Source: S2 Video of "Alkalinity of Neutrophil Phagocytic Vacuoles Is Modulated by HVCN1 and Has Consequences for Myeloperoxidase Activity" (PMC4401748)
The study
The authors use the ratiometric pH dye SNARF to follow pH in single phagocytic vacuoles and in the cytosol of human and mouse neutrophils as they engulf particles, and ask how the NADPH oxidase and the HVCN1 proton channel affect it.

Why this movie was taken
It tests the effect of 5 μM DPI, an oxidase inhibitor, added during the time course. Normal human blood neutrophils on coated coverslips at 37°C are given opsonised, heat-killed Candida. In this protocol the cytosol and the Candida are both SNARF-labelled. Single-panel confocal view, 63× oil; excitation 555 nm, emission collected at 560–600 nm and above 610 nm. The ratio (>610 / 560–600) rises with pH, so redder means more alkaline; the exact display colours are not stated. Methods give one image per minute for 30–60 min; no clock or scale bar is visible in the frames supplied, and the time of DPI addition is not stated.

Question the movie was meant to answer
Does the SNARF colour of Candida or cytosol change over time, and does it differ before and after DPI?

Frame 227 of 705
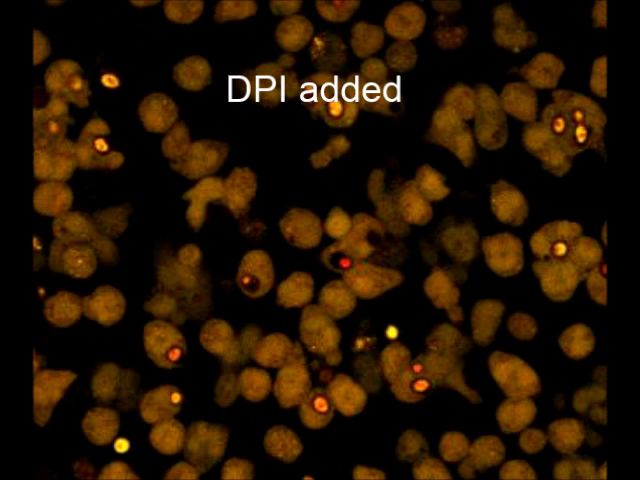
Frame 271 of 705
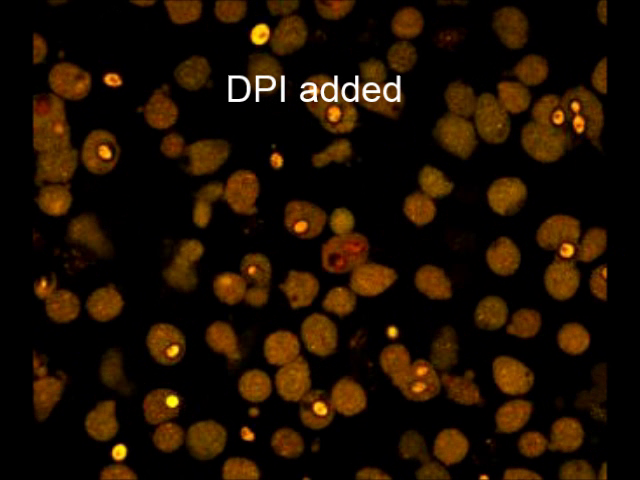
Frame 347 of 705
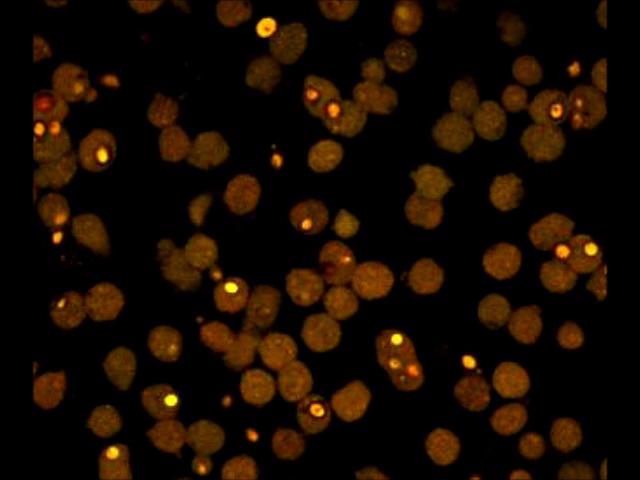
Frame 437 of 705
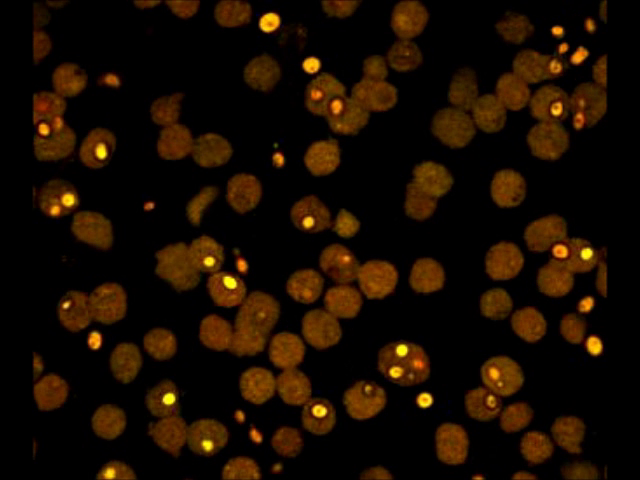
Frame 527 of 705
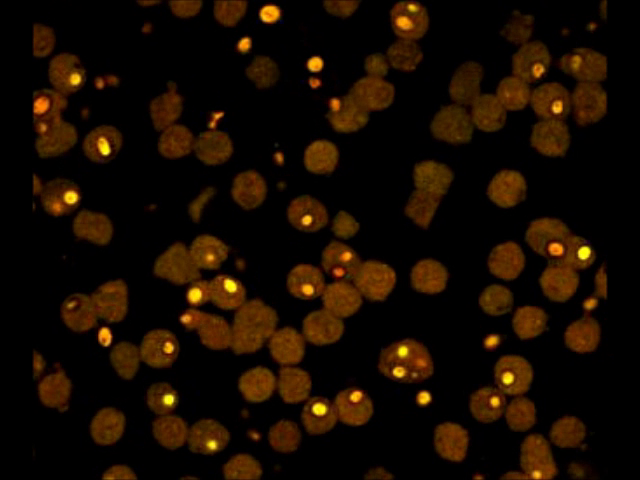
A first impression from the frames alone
One vacuole stays alkaline long after DPI, then falls late. Seen: several vacuoles lose their high ratio within about two to three images of DPI, while the margin vacuole is still clearly high at 347-437, is falling at 527 and is low by 594-617. Its dye therefore still responds. Simple passive re-acidification would not predict a long hold followed by a late fall unless proton supply changed or residual electron transport ended. Inference: recovery speed may report each vacuole's own proton conductance (HVCN1 still conducting, V-ATPase, granule load), its buffering, or incomplete DPI block in that cell.

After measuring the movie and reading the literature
One neutrophil vacuole stays alkaline long after DPI
After an oxidase blocker was added, five yeast-containing vacuoles that could be followed in human neutrophils lost their alkaline signal within about four minutes, but one at the field edge kept it for about 20 minutes before losing it, for a reason the movie cannot show.

What cannot be tested comes first. The movie has no oxidase readout, no second DPI movie, and no drug that separates proton channel from proton pump, so the cause is open.

When a neutrophil swallows a yeast particle, its oxidase makes the vacuole alkaline. DPI blocks the oxidase, and the alkaline signal should vanish. Of 13 red particles at the moment of DPI, five could be followed, and all five recovered within one to four images. Four were lost to focus, tracking jumps or the field edge and three were not clearly alkaline. The remaining one, at the left margin, behaves differently, as the first reader said.

The movie is 43 images, probably one per minute. In unsaturated pixels, the margin particle's green/red value is 0.13 at DPI, 0.18 five images later, 0.30 at fifteen and 0.36 at nineteen, then 0.48 at twenty-one, 0.59 at twenty-three and about 0.75 by thirty. Other particles of equal brightness have medians of 0.57-0.69. It was therefore still alkaline about 19 images after DPI, and the late fall is not only clipping. The 'hold' slopes downward, but a realistic exponential fits worse than a curve with a late acceleration, which supports the reader. Against a clean reading, the first three images after DPI are out of plane, and the particle brightens nearly twofold just before the fall, which pH alone should not do.

The control without DPI gives mixed help. Some vacuoles there also stay alkaline and then fall unaided, four of five hand-picked ones among them, and Fig 3E shows such falls at 20-30 minutes. Counted without picking, however, only 8 of 77 alkaline tracks verifiably fell, three after 17 or more images, while 43 stayed alkaline. A natural end to the burst is possible but not the rule. Incomplete block by DPI followed by a natural end is my best guess, at about 40%. Slow acidification through strong yeast buffering and a dye that flattens at high pH is close behind. DPI abolishing bulk oxygen use (Fig 2A, mouse cells) and the prompt neighbours speak against an incomplete block.

The source text says DPI rapidly lowers vacuolar pH, yet 2 of 17 traces in its Fig 4C take about ten minutes, and S7 Fig shows a late green rise. A later paper from the group notes that some untreated vacuoles re-acidify within 30 minutes. The margin vacuole is one longer example of that spread. It does not show what sets the speed.

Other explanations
(a) Ordinary but slow re-acidification from a very alkaline start, about 35%. For: its G/R (0.13) was among the lowest at DPI; Candida buffer strongly above pH 9 (S1 Fig); SNARF flattens near pH 10-11 (Fig 3D), so steady proton entry can look slow then fast. Signal drifts down from the first readable image. Against: a plain exponential with a realistic floor fits worse than a sigmoid. Its natural comparison, the similarly alkaline (345,262), left focus after +1, so the test could not be run.
(b) Low proton conductance, V-ATPase or granule load in that vacuole, about 15%. Nothing in the movie separates these.
(c) Focus or display artefact as the main cause, about 10%. For: out of plane at f227-257, dim at f271-467, brightening just before the fall, clipping after. Against: same-brightness pixels (R 120-160) change from 0.18 at f287 to 0.60 at f617, and a recovered particle out of focus at R about 120 stays 0.50-0.55.
(d) Particle swapped for another: unlikely; position is stable within a few pixels from f287.

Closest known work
Nearest: PMC4401748 (source, opened). Same: 2 of 17 vacuoles slow after DPI in Fig 4C, and late falls without DPI in Fig 3E. Different: none held as long after DPI, and the passages read do not discuss slow ones. What is left as new is one longer example (about 20 min rather than about 5 min of hold).
PMC5329019 (opened, passages): some human vacuoles return to more acidic levels within 30 min; vacuolar pH falls into two groups. No late DPI addition in the passages read.
PMC5564471 (opened, passages): DPI present during phagocytosis; all phagosomes acidic.
PMC6405516 (opened, passages): DPI pre-incubation and a CGD patient; population time courses.
PMC10952784 (opened, passages): review of Hv1, V-ATPase and oxidase control of phagosomal pH.
PMC12444860 (not opened; abstract): PI3K pulses on about 12% of neutrophil phagosomes; a different signal.

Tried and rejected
Pure clipping: rejected by unsaturated pixels. Defocus alone making a particle red: rejected by (171,354) out of focus. Field-wide focus change at the fall: not found; the same measure does pick up the plane changes at f361 and f631.
My first claim that an R/G exponential fits as well as a sigmoid was withdrawn: it held only with an impossible negative floor. My first claim that the fall matches the usual untreated schedule was narrowed: most untreated S1 tracks (43 of 77) did not fall.
Tracking failures, not used: margin at f227-271 and in the a check tracker, which jumped off it; (345,262) and (360,237) after DPI; S1 (90,69), whose late yellow particle is not the same one. Possible second slow vacuole: in cell D a dim red particle at f317-347 and an orange one at f511-541, not continuously in focus; particle H (418,360) stays near 0.45 and is not clearly alkaline.
Absolute pH was not estimated. Searches on late DPI addition or delayed re-acidification found no matching single-vacuole report.

